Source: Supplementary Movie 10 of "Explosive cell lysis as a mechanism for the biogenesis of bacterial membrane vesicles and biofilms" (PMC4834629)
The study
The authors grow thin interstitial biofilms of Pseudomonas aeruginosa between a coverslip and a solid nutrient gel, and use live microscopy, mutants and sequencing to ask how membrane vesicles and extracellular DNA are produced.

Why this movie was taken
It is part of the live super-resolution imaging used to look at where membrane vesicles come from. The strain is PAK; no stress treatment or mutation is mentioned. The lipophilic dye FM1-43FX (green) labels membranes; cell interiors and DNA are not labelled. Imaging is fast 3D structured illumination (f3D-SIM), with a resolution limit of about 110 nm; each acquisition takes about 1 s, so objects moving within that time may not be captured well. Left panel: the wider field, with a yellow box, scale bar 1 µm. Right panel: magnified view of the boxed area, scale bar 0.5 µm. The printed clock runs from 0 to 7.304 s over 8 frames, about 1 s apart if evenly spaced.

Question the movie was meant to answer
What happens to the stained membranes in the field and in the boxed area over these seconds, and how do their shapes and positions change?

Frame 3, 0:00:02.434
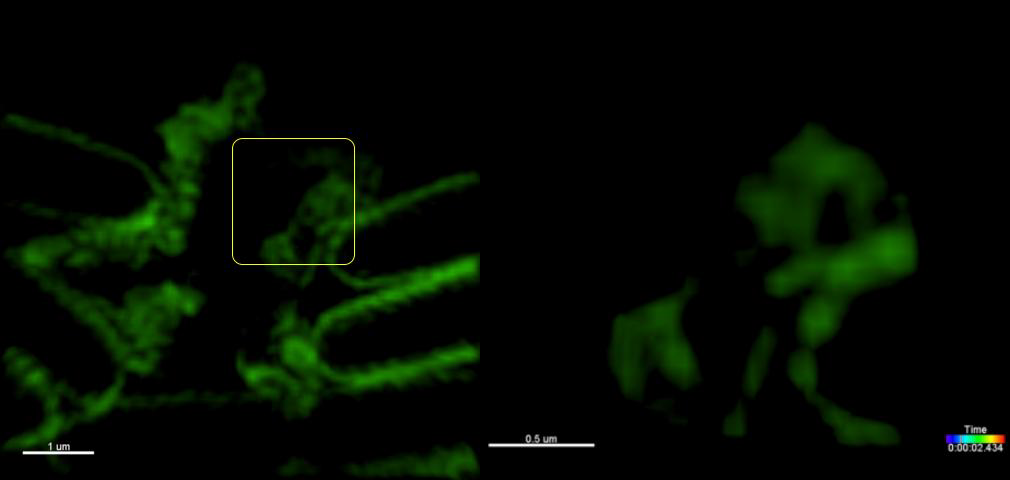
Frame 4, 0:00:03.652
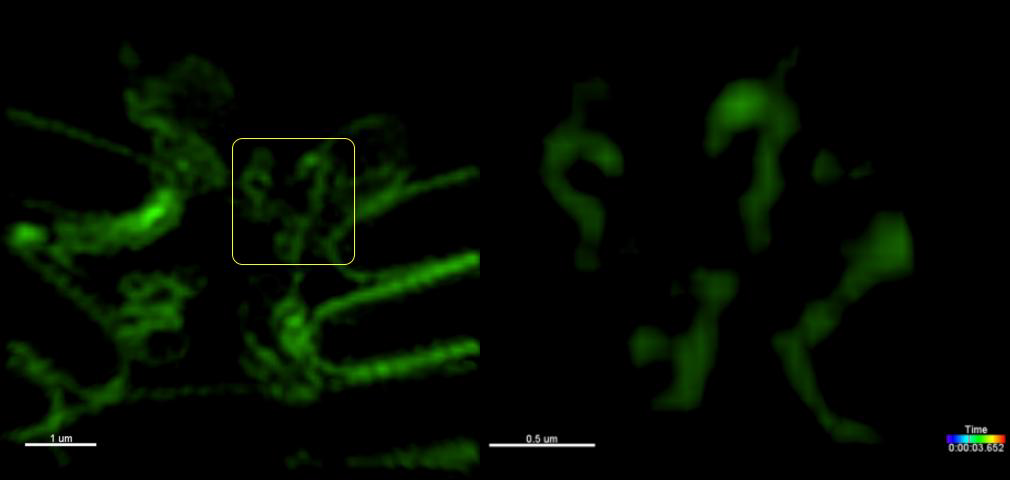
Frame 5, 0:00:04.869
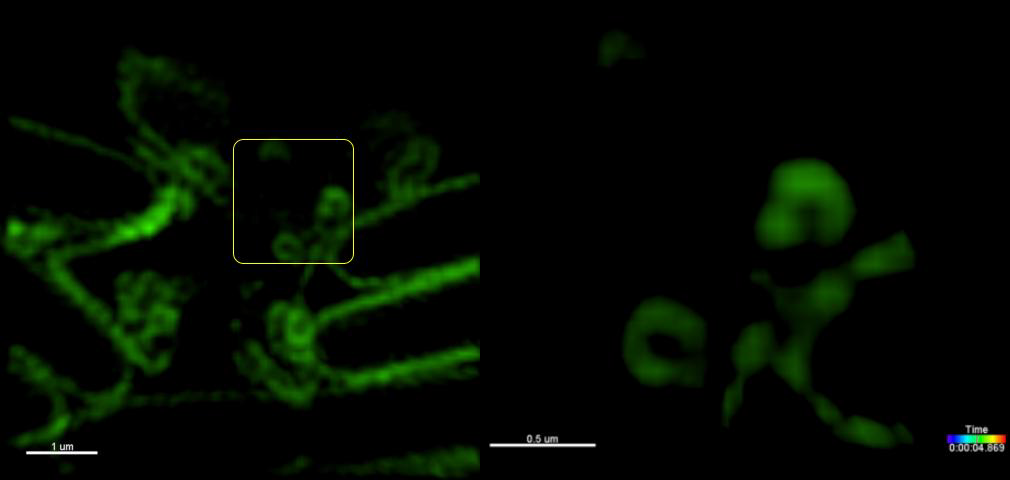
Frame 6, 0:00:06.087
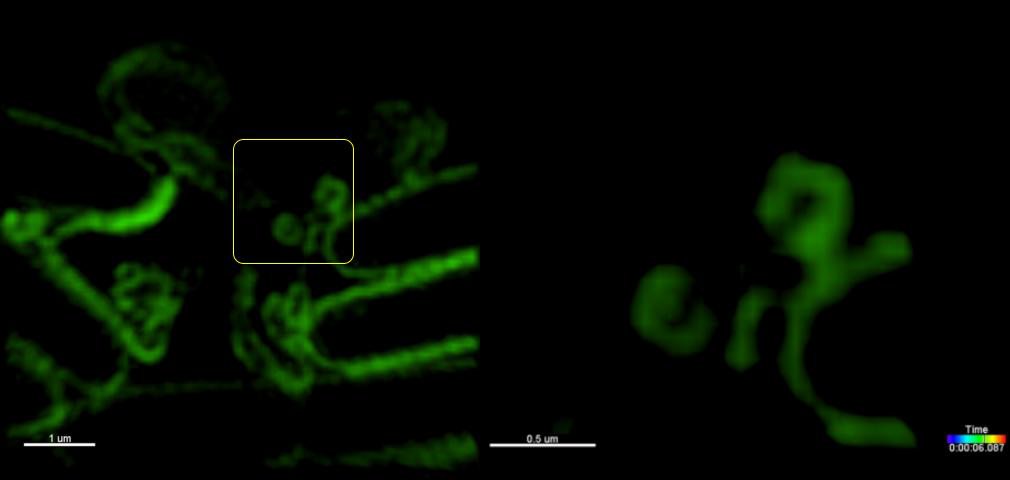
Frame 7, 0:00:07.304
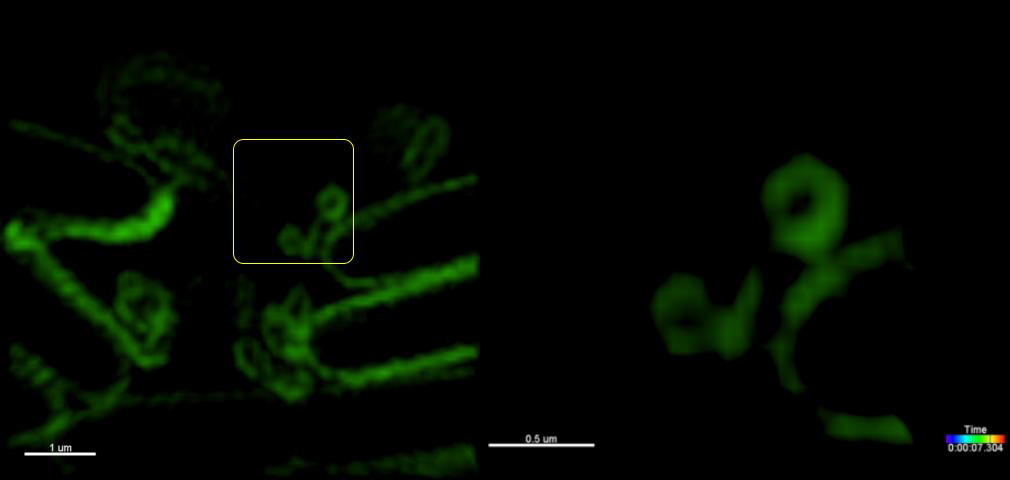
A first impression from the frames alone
The ring closes with its base on a neighbour's pole and remains joined to it. Seen: the arch opens toward the rod at 4.869 s, its open side becomes joined to the rod's polar membrane at 6.087 s, and it is a smooth ring still in contact at 7.304 s. Inference: the neighbour's surface may hold the open edge and help it seal, or the ring may hemifuse with the outer membrane and deliver its contents. A caution: a still image of the last frames would look like a vesicle budding from an intact living rod, although its earlier history points to debris from a different cell.

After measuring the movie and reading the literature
New vesicle comes to rest on neighbouring cell
In the one event filmed, a scrap of membrane from an exploded bacterium forms a ring about 0.4 µm wide and, within about a second, settles against the end of a neighbouring cell and stays there for the rest of the movie, as the authors' own caption says; whether the two membranes fuse, or the neighbour helps seal the ring, cannot be tested with these images.

What the claim needs, a test of fusion or of who seals the ring, cannot be run here: there is one dye, one rendered view and about 110 nm resolution. What can be checked is where the ring goes.

One round cell bursts and two rings can be followed. By 4.9 s one fragment is a horseshoe about 0.4 µm across whose opening faces the pole of the right-hand rod. A dark gap still separates them (saddle 0). In the next three frames the gap is gone; the saddle is 62, 54 and 36 against pole walls of 68, 54 and 63. So the core observation holds. "Smooth ring" does not: the weakest sector is still 0.33 to 0.43 of the brightest, and it lies at the side and later on the far side, not at the rod. That arch and ring are one fragment is inferred across a jump of roughly 0.5 µm, as the authors' arrows also do.

The interpretation stays open but unsupported. For aided sealing: the opening faced the rod and vanished on contact. Against: the smaller left ring curled while separate from the rod (saddle 0, 0, 1), though it is an impure control, since it touches another fragment, keeps a weak sector and reaches the rod in the last frame. Joined signal is also what separate membranes give here: the round cell's wall and this same pole are one band before lysis. In Supplementary Movie 8 one ring lies on a rod with no gap through frame 25. The rod then slides away; in frames 26-29 the signal between them is 0-10% of the display maximum and the ring keeps its wall and hole. That is one ring of one measured, and it was already closed, so it shows that joining need not mean fusion, no more.

The paper already reports the result. Its legend says the new vesicles "come to rest on the surface of a neighboring cell", and Fig. 6b follows this ring to 8.5 s. The text says many vesicles and fragments remained tethered to neighbours. Binding of vesicles to living bacteria without shape change has been imaged by AFM.

The caution about stills resembling blebs is fair, and follows from the authors' statement that vesicles did not appear to bleb from rods. I judge simple, unfused landing about 80% likely for this single event. Two-colour strains or depth data would decide it.

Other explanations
1. The neighbour's surface holds the open edge and helps it seal: about 8%. For: opening faces the rod at 4.9 s, joined in the next frame. Against: n=1; after contact the weakest sector is not at the rod. Untested.

2. Hemifusion or fusion with delivery of contents: about 4%. For: joined signal as strong as the rod wall in frames 6-7. Against: ring lumen still visible in frame 8, and 1 of 1 measured Movie 8 ring separated intact. Contents are unlabelled, so delivery is untested.

3. Overlap at different depths: about 6%. Stacks used 125 nm z steps but the movie carries no z information. Untested.

4. A bleb of the host rod's own membrane: about 2%. Against: the ring is present with a gap at 4.9 s (saddle 0), and the paper reports no blebbing from rods or round cells.

Rendering artefact: threshold and interpolation can set whether a gap is displayed, but both panels agree for three frames.

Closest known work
Nearest: PMC4834629, the source (passages read, Figs 5, 6, 8 viewed). Same event, same ring, same resting place. Left over: only the untested ideas of aided sealing and fusion, plus the measured side of the opening.

PMC9769862 (passages read): high-speed AFM of MVs bound to living Paracoccus cells; shape unchanged on binding, physical properties shift; cites earlier TEM with possible outer-membrane fusion sites for P. aeruginosa MVs. Uses added, already formed MVs, not a closing fragment.

PMC8289217 (passages read): phage-lysed E. coli; MVs from fragments and, separately, blebs on intact cells.

PMC8958291 (passages read): MVs from lysing Paracoccus; no neighbour contact in the passages read.

PMC7532143 (passages read): B. subtilis nanotubes from dying cells, apparent links to neighbours judged an illusion. Similar caution, different structure.

PMC8455137 (passages read): cryo-tomography of attached vesicles on intact and lysed cells.

PMC6375607 (passages read): several MV origins in P. aeruginosa biofilms.

PMC2876431 (P. aeruginosa MV-cell association): tried, could not be opened.

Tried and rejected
- Duplicate frames: none; all eight differ.
- Registering right panel to left: weak correlation (0.50-0.65), so sub-100 nm co-motion was not used.
- Co-motion as a test of attachment: rejected, the whole field jumps.
- Joined signal as proof of fusion: rejected on the frame 1 control and the Movie 8 ring.
- Left ring as proof of rod-free closure: weakened to "rod-free curling", because it keeps a weak sector and touches another fragment.
- Movie 9: too crowded after lysis to follow one fragment onto a rod.

